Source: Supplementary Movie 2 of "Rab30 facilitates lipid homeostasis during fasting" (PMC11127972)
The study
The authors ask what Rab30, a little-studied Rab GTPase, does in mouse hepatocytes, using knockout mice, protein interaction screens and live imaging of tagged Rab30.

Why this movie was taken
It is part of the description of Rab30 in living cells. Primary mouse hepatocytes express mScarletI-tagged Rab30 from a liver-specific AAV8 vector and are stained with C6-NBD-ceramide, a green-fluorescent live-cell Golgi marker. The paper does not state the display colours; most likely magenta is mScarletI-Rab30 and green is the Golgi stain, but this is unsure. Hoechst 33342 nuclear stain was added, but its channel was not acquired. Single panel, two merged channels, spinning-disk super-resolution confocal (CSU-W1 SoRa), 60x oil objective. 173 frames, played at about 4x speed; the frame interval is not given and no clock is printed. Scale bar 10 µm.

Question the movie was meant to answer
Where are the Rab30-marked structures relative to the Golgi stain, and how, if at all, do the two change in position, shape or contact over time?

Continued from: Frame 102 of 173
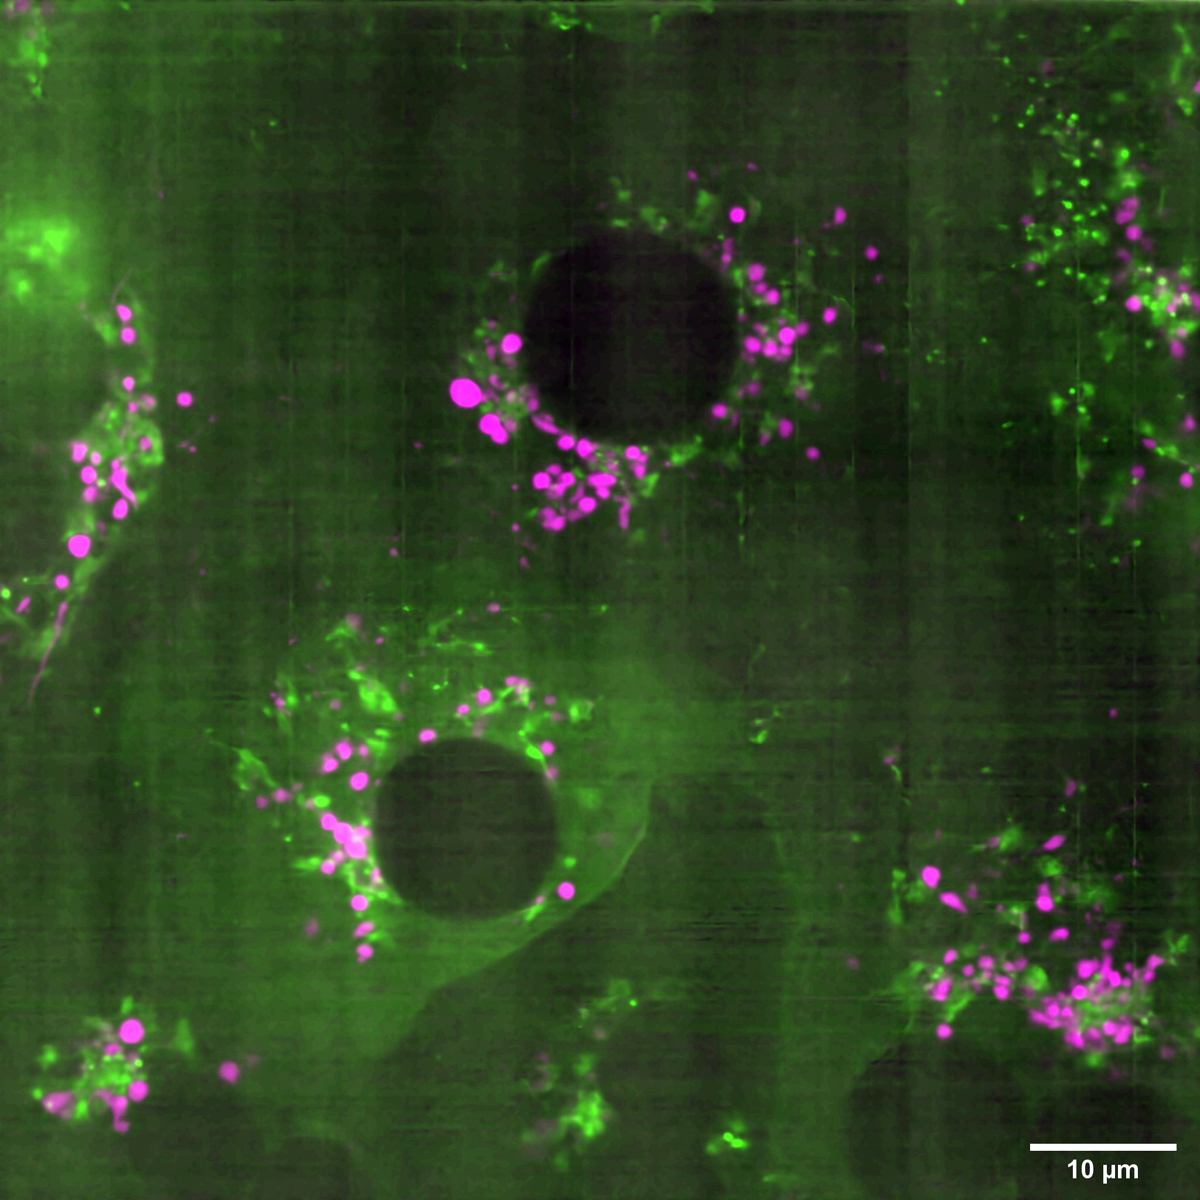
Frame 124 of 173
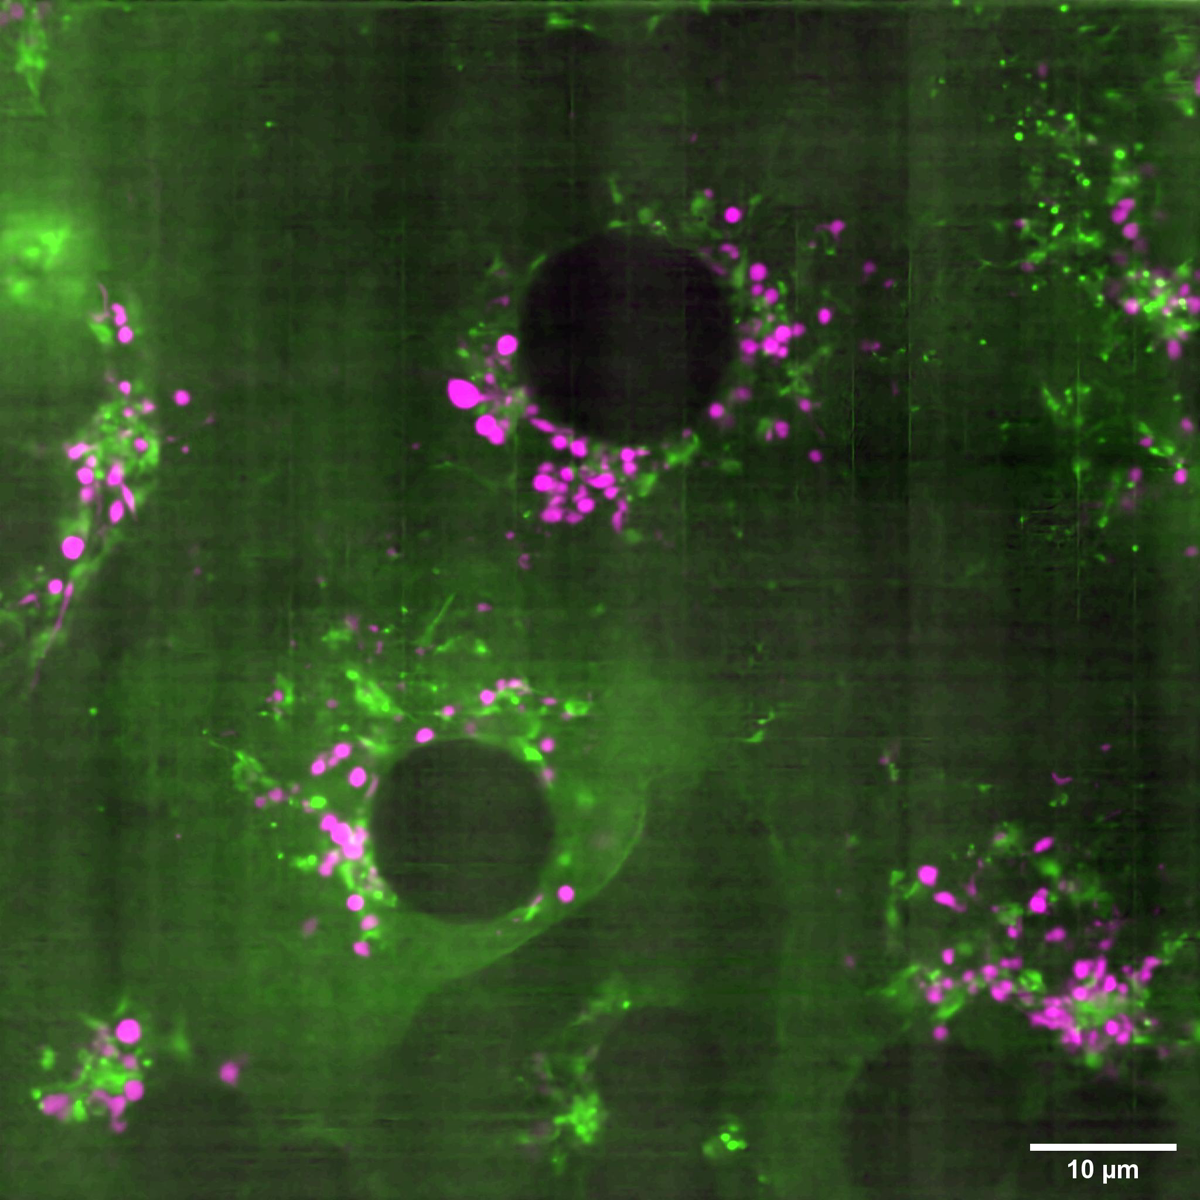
The Golgi-derived ceramide membranes and the Rab30 membranes again extend thin processes separately. In the cell with bright cytoplasm, a loose ceramide strand beyond the main Golgi patches becomes a straight process about 3–4 µm long by the middle of the interval and stays so. Motor tension along a microtubule probably holds it taut. It carries no obvious Rab30.

In the left-hand cell, the lower Rab30 process persists, so the conversion of that body was not a brief excursion. It slides inward by about 1.5 µm, until its thicker inner end lies beside the neighbouring round body. Higher in the same Golgi, the tail of the former wedge-shaped body thickens into a spindle joined to its parent only by a narrow neck, as if close to dividing. In the cell with bright cytoplasm, two Rab30 bodies beside the nucleus, separate at first, become linked by a narrow Rab30 bridge; a connecting tubule or a third small body between them could look the same. In the lower-right cell, a pointed Rab30 body becomes rounder, and a small outlying one now looks curved, so the membranes can deform, though tilt or focus could contribute.

Most large Rab30 bodies remain beside Golgi membrane, without clear fusion or transfer between the markers.

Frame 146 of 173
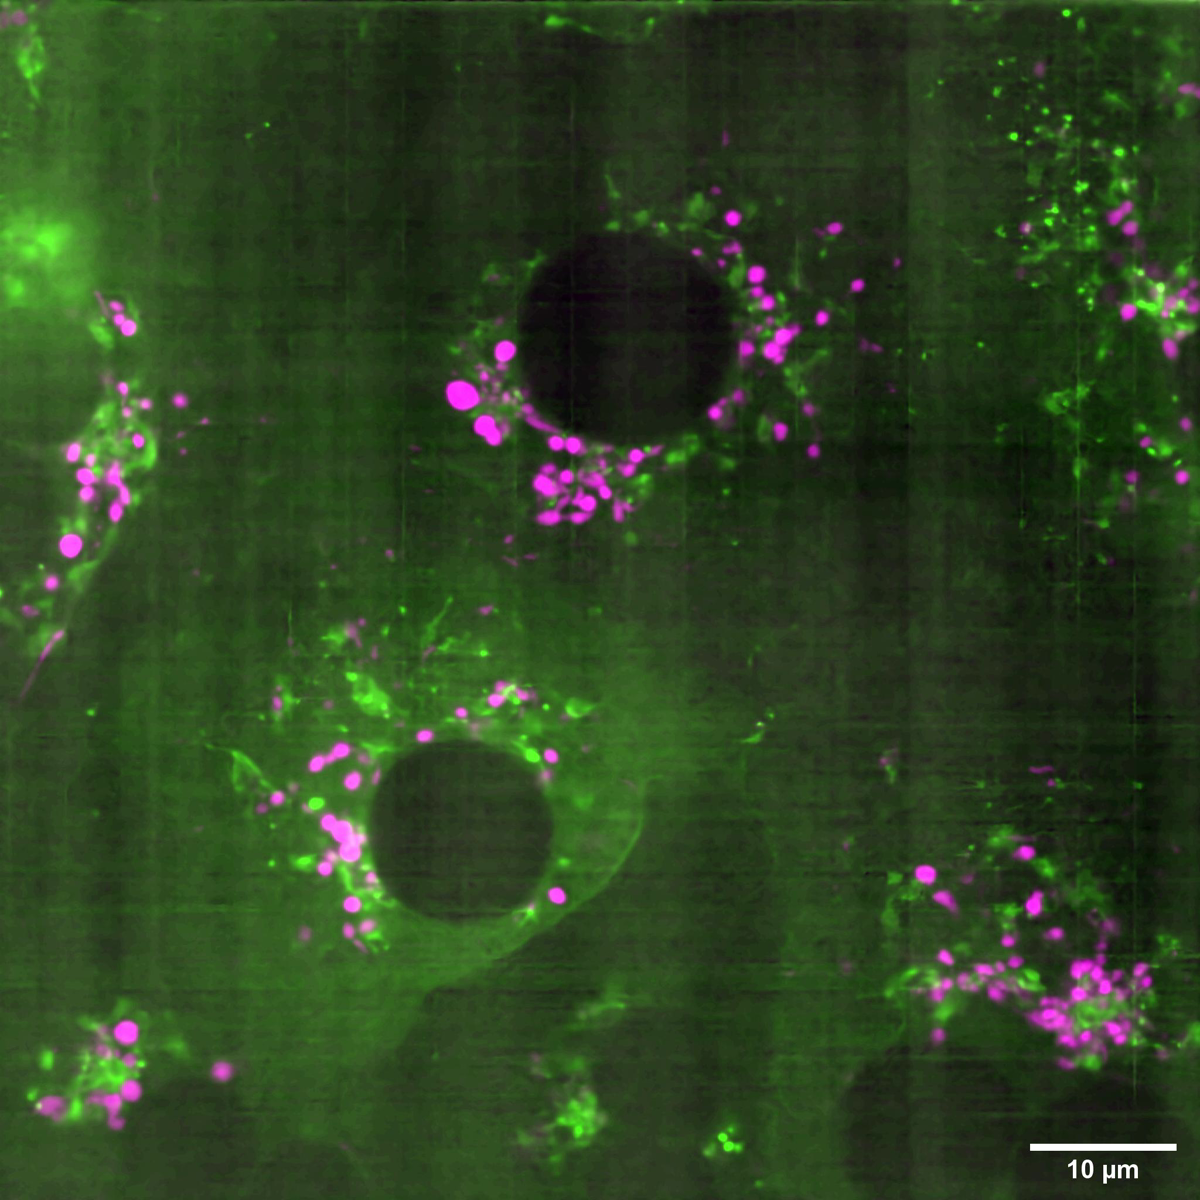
The Rab30 membranes keep deforming and shifting locally, with no general move toward or away from the Golgi. In the lower-right cell, the small curved Rab30 carrier beyond the Golgi stretches into a short rod, becomes compact, then lengthens again while staying in the same neighbourhood. Opposing motors or intermittent attachment to a microtubule could do this, though tilting of a rod would look similar.

In the left-hand cell, the lower Rab30 process stays beside the neighbouring round body for most of the interval, then its thick inner end shifts about 3 µm outward within about four frames, leaving a thick inner part and a thin outer strand. Such a fast step suggests motor pulling or release of a tether. The round body itself swings away from the largest body below the Golgi, to almost 4 µm, and comes back. The spindle higher up briefly parts from its parent body, then touches both it and the body below; whether membranes divided or rejoined cannot be resolved.

In the central cell, the largest body starts to relax from a teardrop toward a rounder shape without leaving its place. In the cell with bright cytoplasm, the outlying ceramide patch becomes a curved process without obvious Rab30, while the straight strand persists. Most Rab30 bodies stay beside Golgi membrane, without clear fusion or transfer between the markers.

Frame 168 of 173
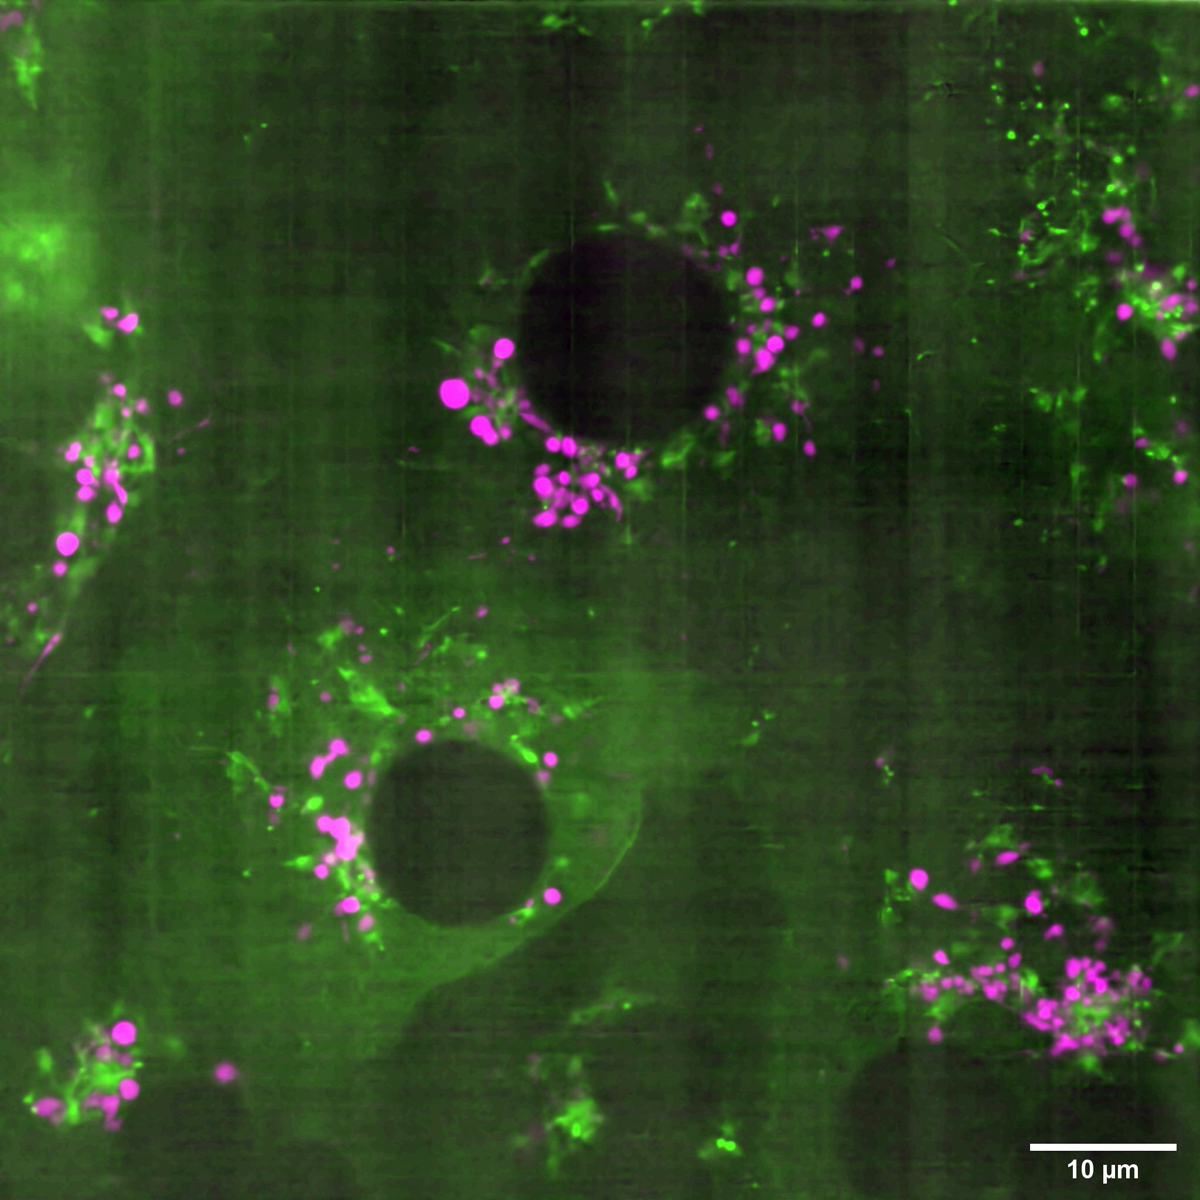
The Rab30 membranes keep reshaping within their Golgi neighbourhoods, and a few bodies shift by about a micrometre while most stay put. In the left-hand cell, the small round body below the largest one ends more than 1 µm closer to it, with a gap of about half a micrometre. It had swung outward by a similar amount before, and has come about as close in an earlier interval without joining, so it looks more like back-and-forth movement on a tether or microtubule than directed docking. The lower Rab30 process persists but its outer strand is shorter and fainter, consistent with retraction or tilting out of focus. In the lower-right cell, an upper round body becomes elongated, so deformation is not confined to one cell, and in the central cell the largest body is round again.

In the cell with bright cytoplasm, a compact ceramide patch above the nucleus is drawn into a thin outward process, again without obvious Rab30, while the outlying curved process becomes more broken. The two linked Rab30 bodies beside the nucleus stay bridged.

The two markers thus remain close neighbours with partial overlap, remodelling separately. I see no clear fusion or transfer, although brief contacts between frames could be missed.

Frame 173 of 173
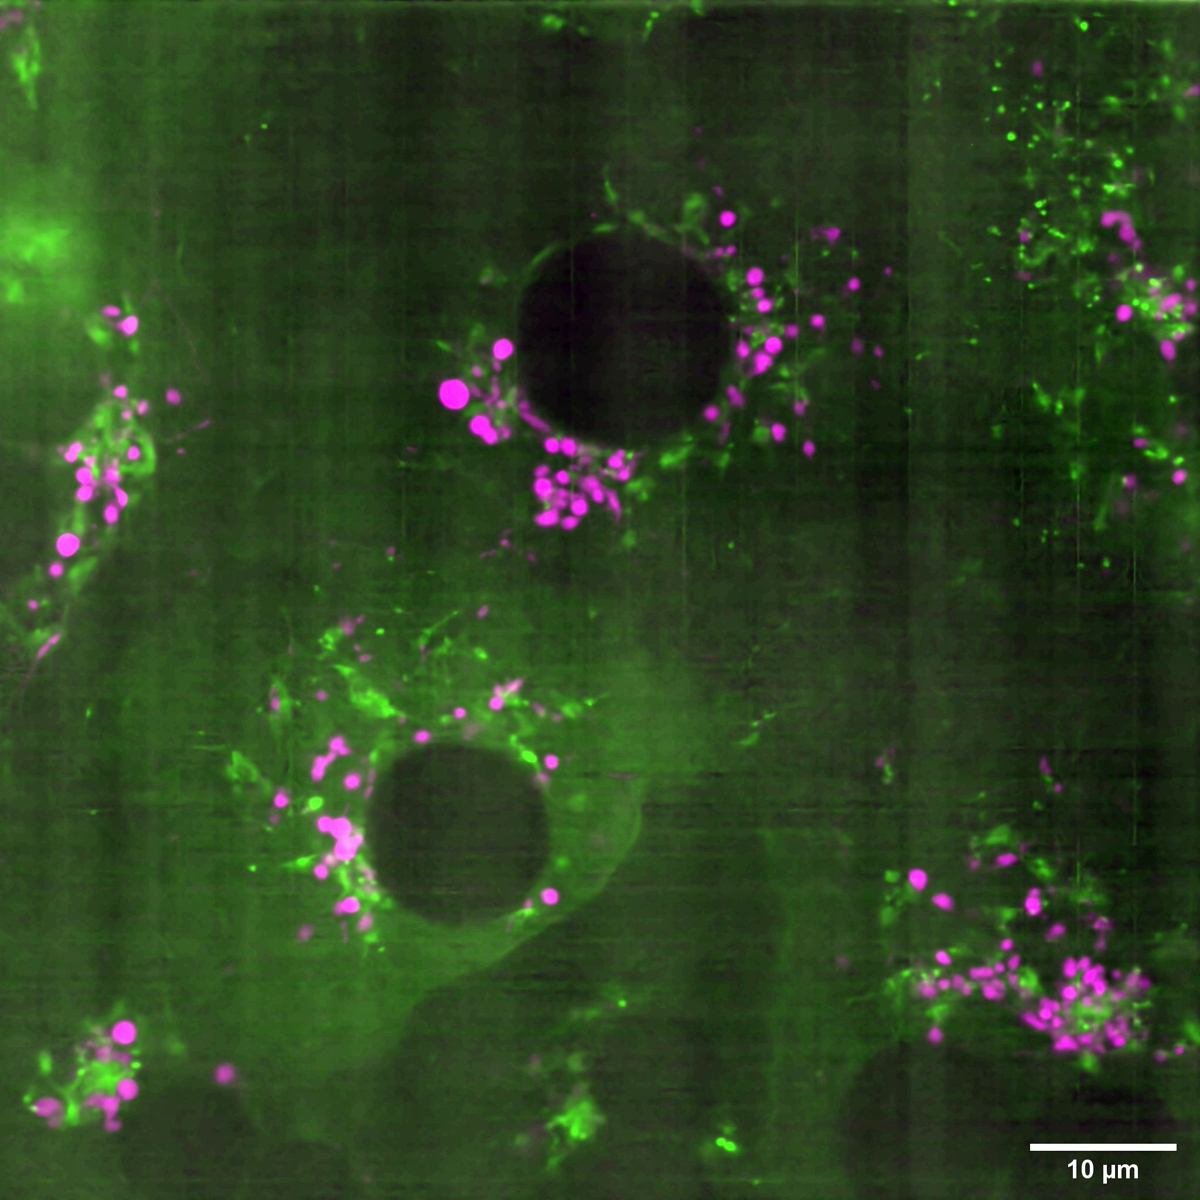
The Rab30 membranes make only small local shape changes over this short final stretch, while the two markers keep their arrangement. In the lower-right cell, the small Rab30 carrier beyond the Golgi turns from lying roughly crosswise to pointing more toward the main cluster without travelling, as if pivoting on a tether or microtubule. In the cell with bright cytoplasm, a tight Rab30 group above the nucleus becomes more drawn out, though small bodies shifting in depth could look similar. In the left-hand cell, the small body that had approached the largest one remains separate, so that approach has not led to visible fusion.

Across the movie, Rab30 marks mostly stationary bodies beside ceramide-rich Golgi, plus tubules and small carriers that reshape. Long-lasting proximity fits a Golgi-linked compartment, probably tethered, but this movie cannot establish membrane contact, cargo transfer or what Rab30 itself does; that would need knockout comparison or compartment markers.

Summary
Hepatocytes process secretory proteins and lipids in Golgi stacks spread around the nucleus, and Rabs recruit effectors to such membranes. Assuming the likely channel assignment, which the paper's Rab30-only movie supports, Rab30 marks mostly round bodies, up to about 2 µm wide, crowded among ceramide-rich Golgi membrane from frame 1 to 173. Most keep their neighbours once common drift is discounted, probably by tethering or crowding.

Thinner membranes are more dynamic. In the left-hand cell, a Rab30 tubule about 7–8 µm long separates from a strand at its tip soon after frame 1, shortens to about 4 µm by frame 36, parts from the Golgi edge by frame 80 and persists as a short beaded thread to 173. The freed strand stays visible until about frame 98. A drop-shaped body with a faint tail, present from frame 1, is drawn out within a frame or two near frame 100 into a process about 7 µm long, which then slides and shortens. Golgi ceramide separately extends and loses processes without obvious Rab30, notably in the cell with bright cytoplasm. Microtubule motors probably drive both, but were not labelled.

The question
The movie answers this partly. Rab30 bodies sit beside and among Golgi membrane, with only partial overlap, throughout: at frame 1 about two-thirds of the Rab30 area lies within 1 µm of bright ceramide, against about one-seventh when the two are artificially displaced, yet few per cent coincide. Position changes little: most bodies hold station, while a few wander by a micrometre or two, as one does in the left-hand cell, and small carriers run several micrometres (frames 1–17). Shape changes in both: Rab30 bodies and tubules interconvert (frames 50–102) and ceramide processes fluctuate independently. Proximity lasts, and one contact looks stable: a ceramide ribbon curves around a single Rab30 body from about frame 10 to the end. I saw no clear fusion or transfer between the markers. Contact below the resolution limit, rates and Rab30's function remain unresolved, and the channel assignment is inferred.

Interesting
1. Some Rab30 bodies turn into thin membrane. In the left-hand cell one does so abruptly near frame 100, and a wedge-shaped body extends a tail, takes it back and extends it again (frames 50–102); in the central cell a body becomes a strand linked to its cluster at about frame 80. Bodies and tubules may be states of one compartment. Confidence is fairly high for the shape change, since the paper's Rab30-only movie also shows a body sending out a tubule; the cause is a guess. Fast volumetric imaging, with and without nocodazole, would test it.

2. Ceramide-rich Golgi processes mostly lack visible Rab30, so Rab30 may occupy only a subset of Golgi-linked membranes. Confidence is moderate to low, because thin membranes could carry Rab30 below detection. Endogenously tagged Rab30 with cis- and trans-Golgi markers, plus knockout cells, would show whether these processes need it.

3. Rab30 bodies vary widely in size, from about half a micrometre to the largest one in the central cell, about 2 µm, which persists throughout and becomes teardrop-shaped before rounding up again. It could be an endolysosome, a swollen Golgi-derived compartment or an overexpression effect. The size difference is clear; its meaning is uncertain. LAMP1 and Rab7 labelling, an expression series and an untargeted mScarletI control would separate these.

